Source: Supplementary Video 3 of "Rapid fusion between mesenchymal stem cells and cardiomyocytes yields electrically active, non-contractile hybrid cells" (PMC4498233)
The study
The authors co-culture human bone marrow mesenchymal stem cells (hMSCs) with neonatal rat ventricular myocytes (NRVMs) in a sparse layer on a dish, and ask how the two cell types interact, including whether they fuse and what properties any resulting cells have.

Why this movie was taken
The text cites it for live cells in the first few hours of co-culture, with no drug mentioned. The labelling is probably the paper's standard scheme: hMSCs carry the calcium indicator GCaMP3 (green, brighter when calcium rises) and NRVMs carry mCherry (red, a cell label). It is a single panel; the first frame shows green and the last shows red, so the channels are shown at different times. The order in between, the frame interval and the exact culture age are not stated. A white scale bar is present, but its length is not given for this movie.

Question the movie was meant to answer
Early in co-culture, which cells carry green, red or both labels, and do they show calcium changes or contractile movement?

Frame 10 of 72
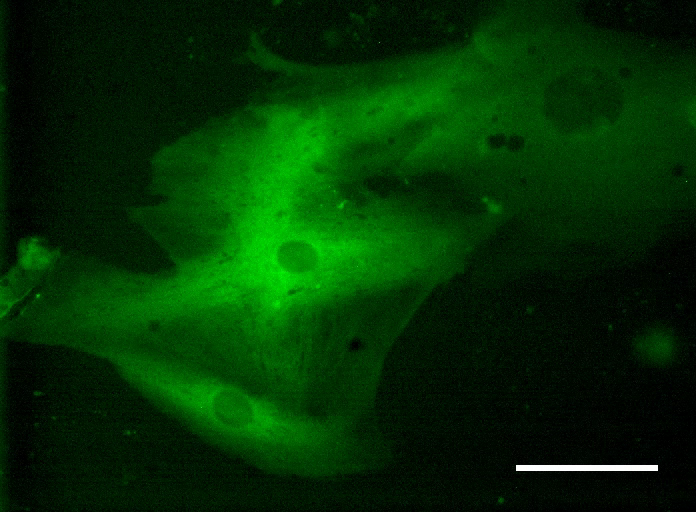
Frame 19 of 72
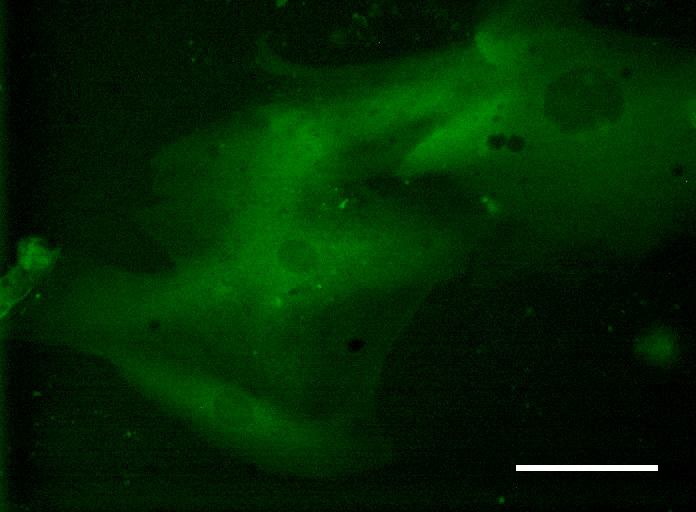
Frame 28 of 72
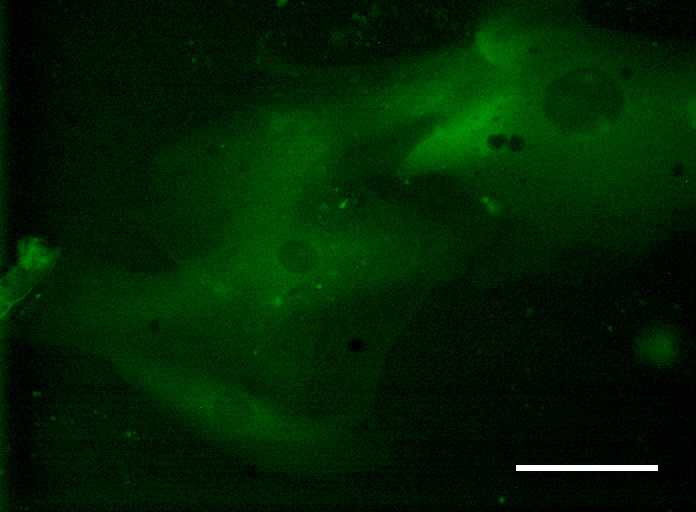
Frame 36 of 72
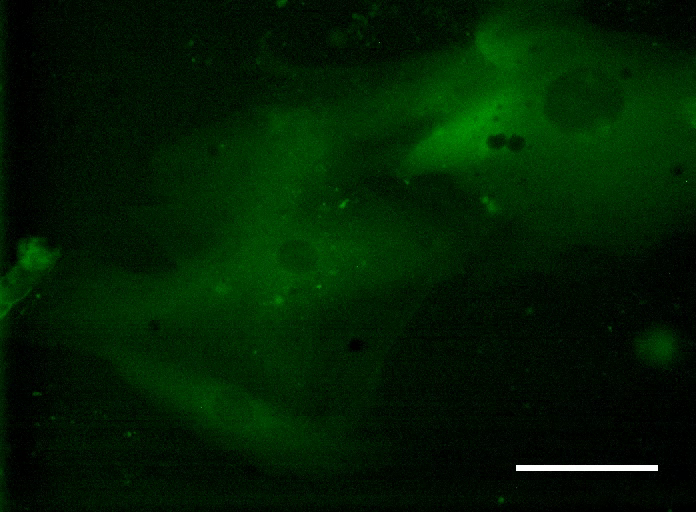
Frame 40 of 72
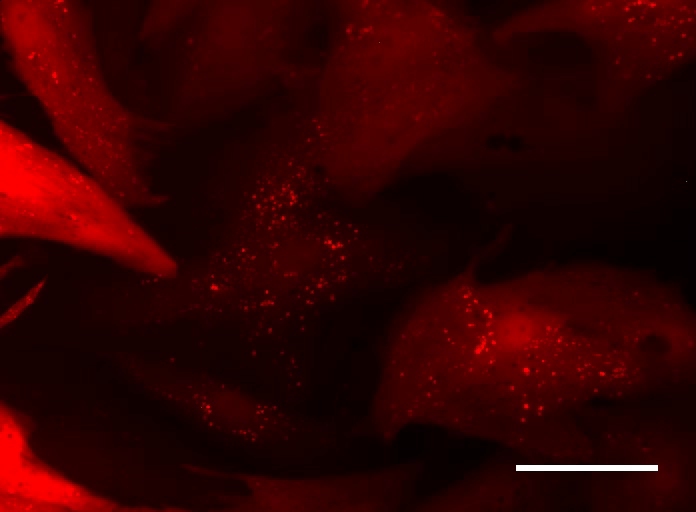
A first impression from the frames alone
Only the two GCaMP3 cells with perinuclear mCherry-channel puncta and nuclear glow fire the fast, beat-locked calcium transient. Seen: the central and spindle cells brighten together by frame 5 and later show many puncta and a weak glow over their nuclei. The upper cell has comparable or higher resting GCaMP3, shows few or no puncta, and answers only slowly in one lobe. Inference: acquired myocyte material (fusion, or large transfer of contents) may go with acquired excitability, whereas simple contact may give only a slow signal. The upper cell also acts as a partial internal control, because plain GCaMP3 bleed-through should not give it fewer puncta or less nuclear glow. With three cells this is a correlation only.

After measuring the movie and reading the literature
Granule-rich part of a fused cell fires first
In stem cells that have just merged with beating heart cells, the calcium flash starts in the part carrying the heart cell's red granules and only over hours reaches the stem-cell part, as the authors had already reported.

First, the limits. The tests that would settle origin (nuclear species labels, a membrane outline, filming before fusion) are missing here, and the claim about firing rests on one transient in three regions. The reader's 'nuclear glow only in the two firing cells' did not hold: the upper nucleus is darker than its surroundings in green and brighter in red in 4 of 8 sectors.

What is seen. Both puncta-rich regions rise quickly (half-rise 4.7 and 5.0 frames, dF/F 2.1 and 1.5). The one puncta-poor region answers late beside the contact (8.4 and 11.4 frames), and its body barely answers. Puncta are about five times denser in firing than in non-firing area (21.1 against 3.9 per 10,000 px). The link is loose: 17% of fast area lies over 30 px from any punctum. 'Beat-locked' has one matching local movement, so repetition is untested.

What it probably means. The authors call this an early fused cell. In both of their fusion time-lapses, red puncta are in the myocyte before green arrives. The hMSC half reached at least half the myocyte's relative response in 0 of 10 early and 7 of 10 late flashes (Video 2), and in 0 of 8 early and 8 of 8 late flashes (Video 5). I infer that the punctate regions here are mostly myocyte territory that gained GCaMP3, and that the upper region is the stem-cell side before it becomes excitable. The puncta would then mark origin, not material acquired by a stem cell.

What speaks against this. The first Video 5 flash brightened the hMSC side too. Puncta do not stay on the myocyte side by count in Video 2, and puncta-free hMSC cytoplasm fires late in Video 5, so puncta are not required. Fibroblasts also carry puncta. A green step at the contact fits a boundary between two cells, so a separate, coupled hMSC remains a real rival.

Is it new? The main result is in the paper: 96.7% of double-labelled and 1.3% of green-only cells flash, and flashing spreads over 2-3 h to the hMSC part. Controls in Figs S3 and S4 show no lysate uptake and no visible puncta in two hMSCs beside fibroblasts. Left over is the slow, lingering calcium at the contact within one beat: seen once, cause untested, not found in six searches. Fast imaging of both halves after a filmed fusion, with and without a gap-junction blocker, would decide it.

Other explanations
1. Upper region is a separate unfused hMSC, coupled by gap junctions, voltage or messenger: 0.28. For: green step at the contact, silent body, bright red neighbours that could supply its apparent red. Against: red nucleus in 4 of 8 sectors; paper reports limited Cx43 and voltage swings without calcium flashes in non-fused hMSCs.
2. Reader's version, hMSCs that acquired myocyte material: for central and spindle regions 0.2, overlapping with fusion. Lysate uptake was not seen in Fig. S3A, which argues against phagocytosis of debris but not against transfer by contact.
3. Independent slow hMSC calcium event: 0.05; against, it begins at the contact and spreads outward in order.
4. Bleed-through or autofluorescence giving puncta and nuclear glow: 0.05. Against: nuclei brighter in red than in green; hMSC-gCaMP3 cells beside fibroblasts show no visible puncta or nuclear glow in red (Fig. S4C, 2 cells, another exposure, day 7). No single-label control at this movie's exposure.
5. Scattered light: excluded for the lobe (peaks while centre falls), plausible for the 4-7% body signal.

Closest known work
Nearest, opened: PMC4498233 (source) - same link between myocyte label and flashing, same delayed spread to the hMSC side. Left as new: only the graded, lingering calcium in the lobe within a single beat (1 transient). PMC3572044 (opened, passages): full and partial MSC-cardiomyocyte fusion with mitochondrial transfer; no calcium map of fused cells in those passages. PMC4175751 (opened, passages): membrane and dye transfer from HL-1 cells to MSCs with little fusion; no calcium transients in those passages. PMC3369562 (opened, passages): VSV-G-directed fusion; no calcium data found in those passages. PMC4800419 (abstract only): hybrid transcriptomes.

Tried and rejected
A one-dimensional diffusion fit (R2 0.88) sat at the edge of the tested range with zero removal, so it does not identify diffusion. Red intensity over time showed no flash-like change, which suits real mCherry, but calcium was not filmed then. Videos 1 and 4 have too few frames per beat for onset maps. Puncta counts in the time-lapses are small and disagree between Videos 2 and 5. Time-lapse frames are snapshots every 2.5 min, so single ratios may reflect phase in the beat; events were chosen by the myocyte side (excess over 15), which favours ratios below 1, so only the trend and early/late counts are used. My earlier wording that early flashes are confined to the myocyte half was too strong and is withdrawn (Video 5 frame 10).

